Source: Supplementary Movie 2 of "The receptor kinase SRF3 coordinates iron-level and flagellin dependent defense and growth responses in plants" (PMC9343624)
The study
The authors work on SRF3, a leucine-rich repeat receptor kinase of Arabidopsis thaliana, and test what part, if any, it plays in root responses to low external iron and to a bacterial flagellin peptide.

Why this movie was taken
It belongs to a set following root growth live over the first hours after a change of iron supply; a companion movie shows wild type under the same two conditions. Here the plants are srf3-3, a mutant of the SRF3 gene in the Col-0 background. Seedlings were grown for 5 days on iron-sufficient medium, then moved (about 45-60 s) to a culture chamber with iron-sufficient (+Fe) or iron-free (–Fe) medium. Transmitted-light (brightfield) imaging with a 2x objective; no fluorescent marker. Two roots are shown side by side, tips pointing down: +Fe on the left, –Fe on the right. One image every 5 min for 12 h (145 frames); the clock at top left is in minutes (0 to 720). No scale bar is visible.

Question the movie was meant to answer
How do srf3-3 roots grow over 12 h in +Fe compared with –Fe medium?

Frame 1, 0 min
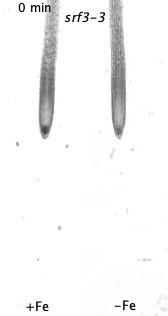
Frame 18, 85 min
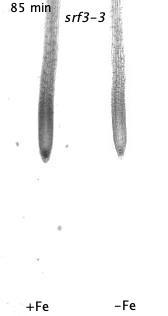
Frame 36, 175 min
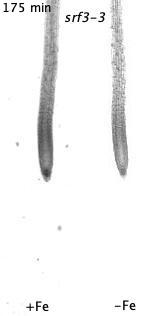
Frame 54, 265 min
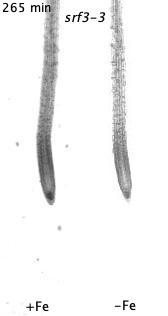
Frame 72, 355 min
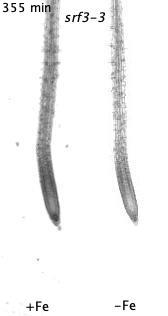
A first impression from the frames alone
The root without external iron covers the same distance as its +Fe neighbour, with no late decline. Seen: both tips start level, advance steadily and finish level after about eleven root widths, and the dense distal zone keeps its length. Inference: the mutant lacks the growth brake that iron withdrawal imposes in the companion wild-type movie. Two alternatives remain: richer internal iron in the mutant, or a lower mutant +Fe baseline, since this +Fe root also grew less than the wild-type +Fe root.

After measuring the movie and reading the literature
Mutant root keeps pace without external iron
In the one pair filmed, a root lacking the receptor SRF3 grew as far in 12 hours without external iron as its neighbour with iron, which is the result the source paper itself reports and plots from many roots.

The filmed result is real, and it is what the movie was made to show. What cannot be tested here comes first: there is one root per medium, no other movie repeats the comparison, and no movie can match internal iron, so cause is out of reach.

In this one pair (1 of 1), the iron-free srf3-3 root travelled 175 px in 12 h and the iron-fed one 173 px. By the paper's own area-under-curve measure the ratio is 0.98, against 0.54 in the single wild-type pair. Over the last hours the iron-free root is no slower (14.1 against 13.8 px/h). Drift and repeated frames are excluded.

Three measurements go against the first reading. The iron-free root starts slower, and still trails at 4 h before catching up; its panel brightens over the first four frames, so the first half-hour is unreliable. The dense distal zone does not keep its length: its optical edge retreats in both roots. And a surge in the iron-fed track is contact with debris.

The wider claim, that srf3 mutants barely slow in 12 h, rests on the paper. Figure 2b separates both alleles from wild type and the text cites these movies for it. But Figure 5g does not separate srf3-3 from wild type, only srf3-2. So srf3-3 is separated in one of two panels. A 2026 study from the same group reports a smaller reduction in srf3-3, with complementation, at a lenient threshold. The mutant is not immune: it slows strongly after three days with ferrozine and grows less on iron-free medium when a callose-synthase inhibitor is added.

A missing brake is therefore a fair but unproven inference. Overexpressed SRF3 gives the same early insensitivity, which a simple brake does not predict. Richer internal iron stays open: mutants stain higher and iron-rich bts-1 responds intermediately, although opt3-2 is oversensitive late. The paper dismissed iron content for flg22, not for this response. A lower baseline does not explain 12-h growth, because iron-fed mutant and wild-type curves nearly coincide; the movie's 0.76 between genotypes reflects an unusually fast wild-type root, or scale (inference). Yet srf3-2 cells are already short on iron. The wild-type movie exaggerates the contrast, and its iron-free root is slow and patchy from the start.

Verdict: observation mostly right, mechanism untested, already reported and plotted, low interest.

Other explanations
1) Richer internal iron in the mutant, about 0.3 as main or contributing cause. For: srf3-3 and srf3-4 stain higher, also after chelation (Fig. 1f; Supp Fig. 2c,d); iron-rich bts-1 is intermediate early ('ab', near 0.96; Supp Fig. 10g). Against: opt3-2, equally iron-rich in RhoNox, is oversensitive at 3 days, a different assay; and 30 min on 0 Fe without ferrozine did not lower WT RhoNox in the elongation zone (Supp Fig. 2a, both 'b'). The needed test, growth with internal iron matched, cannot be run from movies. Not excluded.
2) Lower mutant +Fe baseline, about 0.1 for 12-h growth. For: movie +Fe srf3/WT = 0.76; slightly lower 3-day +Fe rate; srf3-2 +Fe elongated cells as short as WT -Fe (Supp Fig. 4r). Against: population 12-h +Fe curves of srf3-3 and WT nearly coincide (Fig. 2b).
3) Unrepresentative choice of roots, about 0.1 for the srf3 pair (its 0.98 matches the population), high for the WT pair (AUC ratio 0.54 vs population mean about 0.8, near the lowest individual plants). The WT -Fe root is slow from the first half-hour (9.6 vs 13.7 px/h) and its tip looks patchy at frame 1, so some slowness may predate iron loss (inference).
4) Drift or repeated frames: rejected. Equal display scale between movies is assumed, not shown; within-movie ratios do not need it, the 0.76 does.

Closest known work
PMC9343624 (opened): same mutant, assay, movie and conclusion with replication. PMC13666039 (opened at passages): 2026 follow-up repeats 12-h -Fe curves in srf3-3, WT and complemented lines; smaller reduction in srf3-3 than in WT and the WT-complemented line. Nothing is left as new in the main claim. PMC6877711 and PMC2676303 were seen only as search results, not opened.

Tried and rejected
Repeated frames (none); drift (negligible); threshold dependence (small in iron movies, but not for WT flg20); +Fe surge at 5-7 h (debris); constant dense-zone length (both shorten); lower +Fe baseline as cause at 12 h (population curves disagree). Positive control: the tracker finds the slowing in WT -Fe and WT flg22. Not run because not possible here: replicated tracking, matched internal iron, genotype-by-iron interaction.

